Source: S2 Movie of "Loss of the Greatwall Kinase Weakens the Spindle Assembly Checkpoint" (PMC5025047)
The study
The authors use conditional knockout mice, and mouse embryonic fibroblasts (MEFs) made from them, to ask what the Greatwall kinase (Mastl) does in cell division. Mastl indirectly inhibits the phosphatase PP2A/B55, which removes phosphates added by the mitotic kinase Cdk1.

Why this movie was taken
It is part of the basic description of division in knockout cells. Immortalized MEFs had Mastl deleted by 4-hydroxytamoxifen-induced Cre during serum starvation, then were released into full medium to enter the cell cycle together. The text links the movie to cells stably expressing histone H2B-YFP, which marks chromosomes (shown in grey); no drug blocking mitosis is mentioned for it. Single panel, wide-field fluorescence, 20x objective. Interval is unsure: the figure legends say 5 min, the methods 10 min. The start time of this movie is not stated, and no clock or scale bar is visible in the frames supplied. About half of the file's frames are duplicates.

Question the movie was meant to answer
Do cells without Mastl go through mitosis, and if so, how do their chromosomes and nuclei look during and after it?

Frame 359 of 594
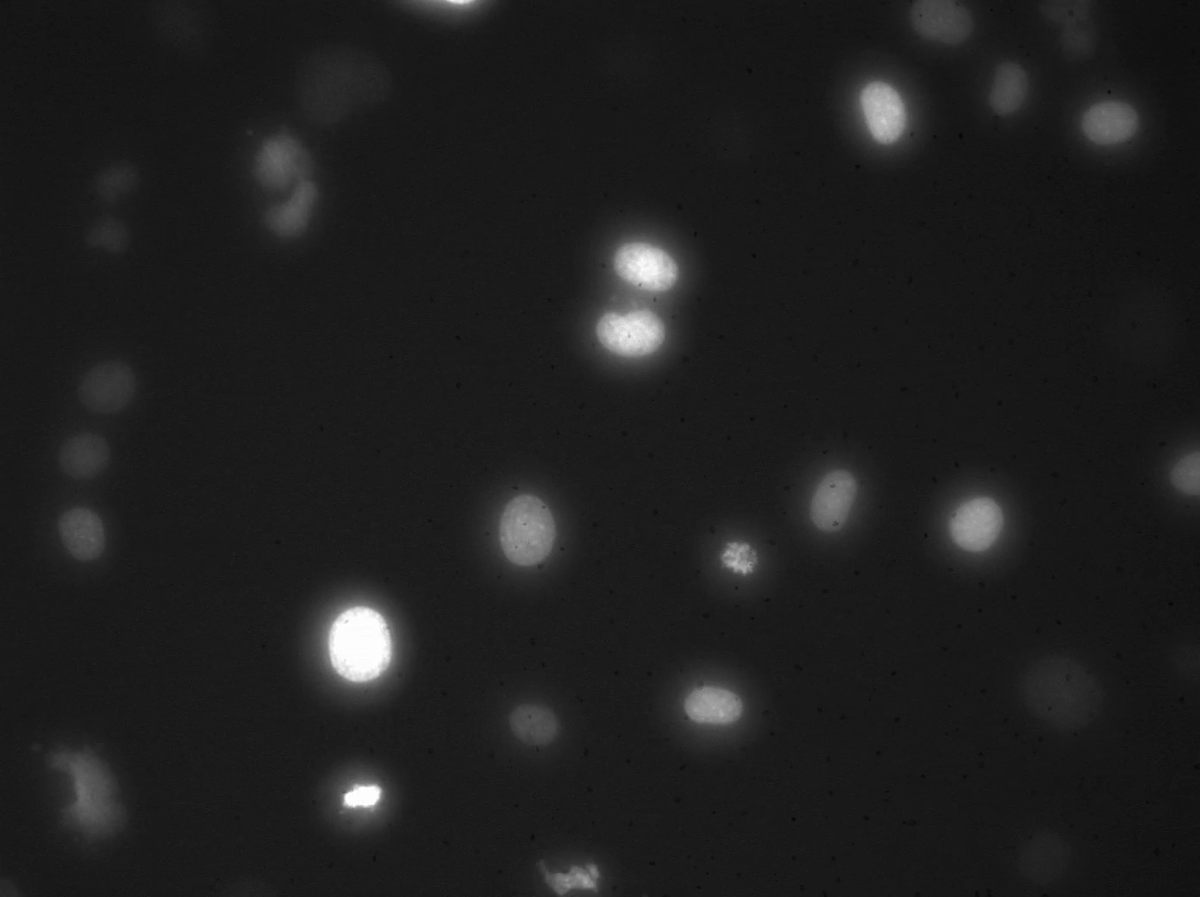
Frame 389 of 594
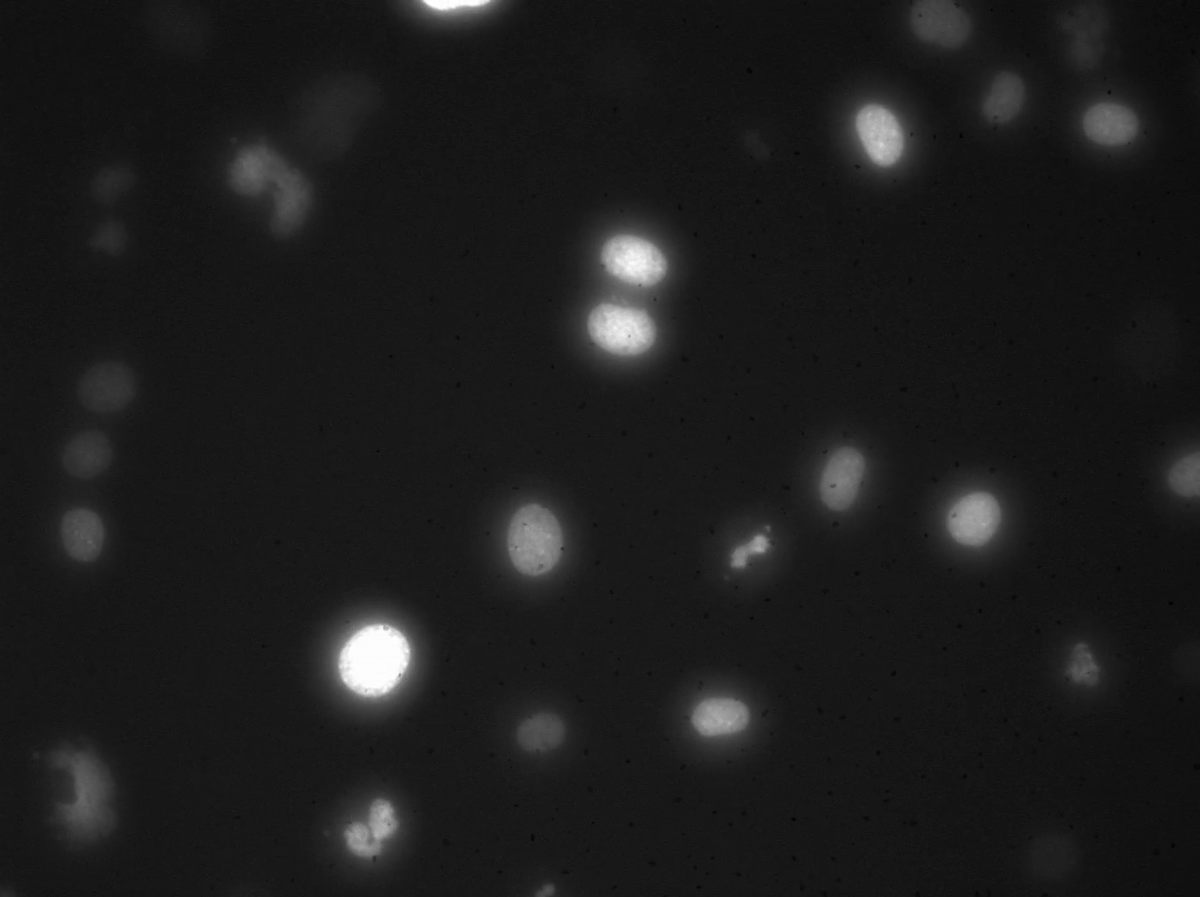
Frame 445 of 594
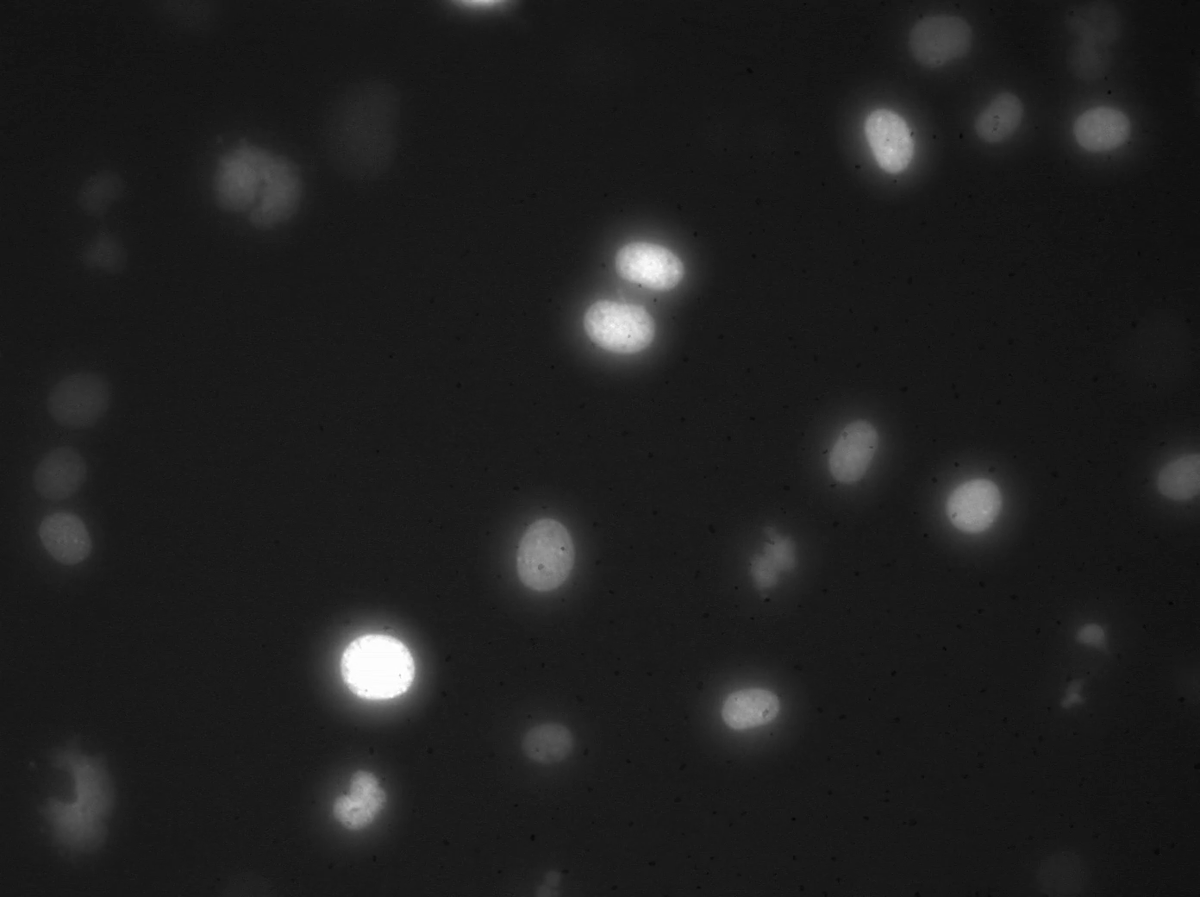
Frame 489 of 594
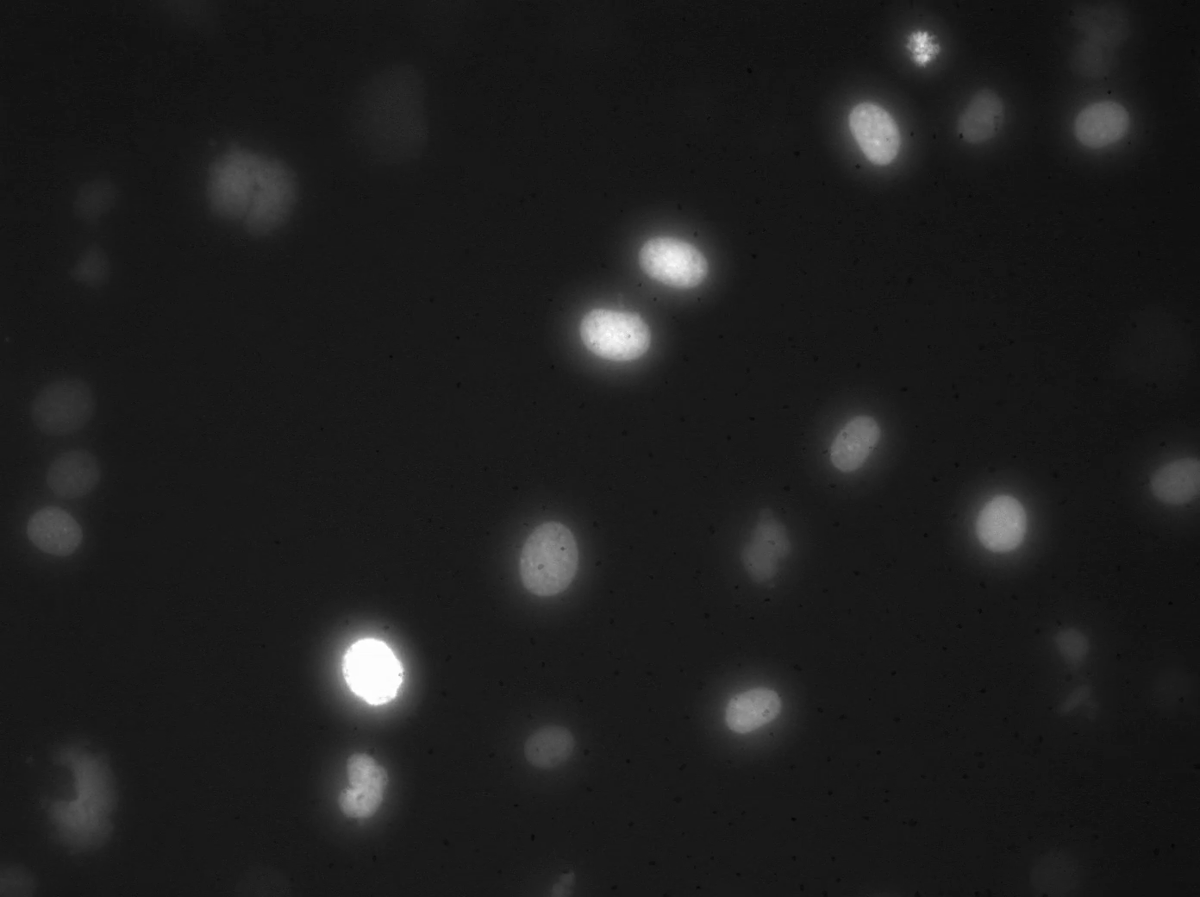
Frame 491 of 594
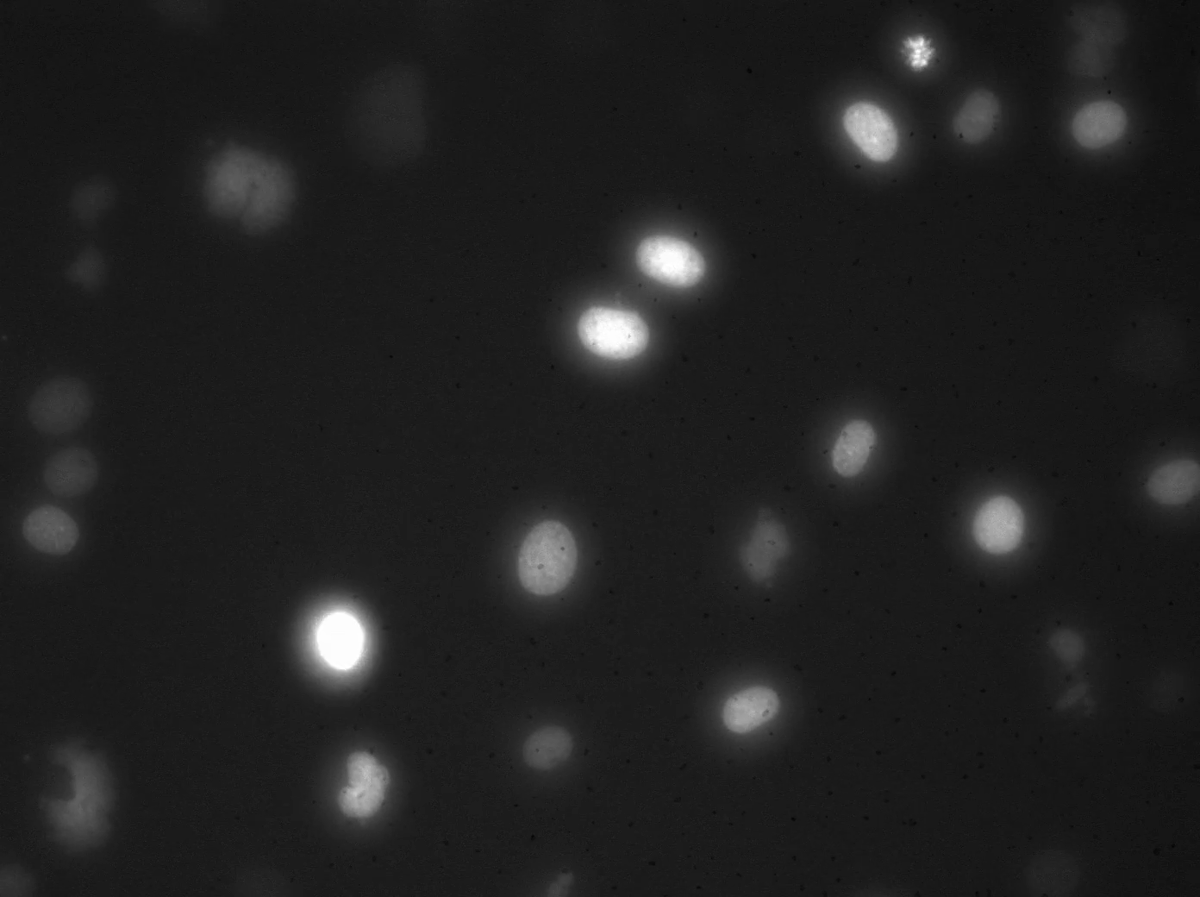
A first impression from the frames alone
Anaphase after a delay, apparently with chromosomes left beyond the poles. Frames: both cells stay as a granular cluster for about 30 and 72 frames, then stretch into two masses with tiny H2B-YFP bodies beyond the outer ends. In the second cell one body lies outside the bar before separation begins. Established: even a few unattached kinetochores normally can delay anaphase. Inference: the checkpoint may engage and delay these cells but not hold until alignment finishes, as if its signal is weakened or erased by phosphatase. Polar chromosomes that have attached and satisfied the checkpoint, or acentric fragments that never signal, could look the same. The repetition in two neighbouring cells makes a chance fragment less likely.

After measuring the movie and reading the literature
Chromosomes separate with bits left outside
In a culture treated to remove the kinase Mastl, two cells waited longer than most neighbours and then pulled their chromosomes apart with tiny bits of chromatin beyond both ends; the source paper already reports division despite misaligned chromosomes, and a later paper suggests such bits are often broken pieces that could not signal a delay.

What cannot be tested comes first: there is no kinetochore, Mad1/Mad2 or cyclin B1 marker, no rescue and no control movie. The cause of the timing, and the nature of the outlying bodies, are therefore open.

What is seen holds in 2 of 2 named cells. Cell 1 is compact by 353-357, stays an irregular cluster about 32 frames and stretches from 385-387 with a small H2B body beyond each end. Cell 2 is compact by 497, forms a plate only at about 555-563, and separates at 568-570, about 72 frames later. Bodies outside its plate are visible before separation, intermittently: by eye from about 531, by detector at 533, 558-562 and 567 but not 534-552. Bodies move with the cells and none is found in empty patches, though the detector gave faint hits in one clean cell.

Across nine divisions scored by eye, bodies appear in 5, beyond both ends in 3. They occur in 2 of 4 long divisions and 3 of 5 shorter ones. This small count gives no sign that bodies go with delay, and so does not favour the idea that they caused it. In S1, one division shows bodies and one does not.

The source paper already reports the event. It cites this movie for progress despite misaligned chromosomes and for somewhat prolonged mitosis; Fig 1D shows dots beyond both masses and Fig 2C the delay. The reader's inference is its thesis: the checkpoint starts but is not maintained, with kinetochore Mad1 and phospho-MPS1 lost and restored by okadaic acid, in nocodazole-treated cells.

A later paper on Mastl-null fibroblasts found non-congressed DNA fragments without centromere or spindle attachment in over 80% of arrested cells. Such fragments would not signal, so separation with them outside the plate is not evidence of override. The reader's point that repetition makes fragments unlikely fails, because fragments are common in this genotype. Brightness here, about 0.2-1% of the cell's H2B, fits fragments but also chromatids or small chromosomes.

The time scale is uncertain: legends say 5 min, methods 10; about 1 min per frame fits Fig 2C better (inference). On that scale cell 1 is within the published spread and only cell 2 exceeds it. Overall: true observation, already reported, mechanism not decidable here.

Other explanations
1. Whole polar chromosomes with live kinetochores, overridden by a weak checkpoint (reader; about 0.25). For: source-paper data in nocodazole; chromatin outside the plate before separation in cell 2. Against: acentric fragments known in the same genotype; bodies in 3 of 5 shorter divisions; no marker.
2. Attached, checkpoint-satisfied polar chromosomes or chromatids (about 0.15). For: bodies lie beyond the masses on the division axis and brightness fits a chromatid. Against: none decisive; not separable here.
3. Debris or earlier micronuclei (about 0.05 for cells 1 and 2). Against: none seen beside these nuclei before, bodies move with the cell. For, in C: micronuclei lie beside its nucleus at 236-238.
4. Delay is ordinary cell-to-cell spread or light damage. For: knockout values in Fig 2C spread about 18-43 min; no control movie. At about 1 min per frame (inference; 5 min would make 32 frames 160 min) cell 1, I and F fall within that spread and only cell 2 (72) lies outside.

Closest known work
PMC5025047 (opened; source, nearest): same movie and event, delay plus anaphase with misaligned chromosomes, read as premature checkpoint silencing. Not stated there: these two cells, identity of the bodies.
PMC7605441 (relevant passages opened; Oncogene 2020, same inducible knockout system): non-congressed fragments outside plate or monoastral ring in 83-86% of Mastl-null cells vs 3-18% of controls, no centromere stain or spindle attachment; median four per cell in spreads. Differs: fixed, arrested cells.
Left as new: only a small live count, that bodies occur in both long and shorter divisions.
PMC5301161 and PMC4400591: abstracts only, not opened.

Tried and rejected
Automatic tracking failed, so divisions were timed by eye. Frame duplication was tested and not found here. Brightness as a test of fragment versus chromosome was not decisive. Continuous detection of the early body in cell 2 failed between 534 and 552. No absolute time or length scale could be recovered. The first version called the interpretation partly supported; the nine-cell count does not bear that out.

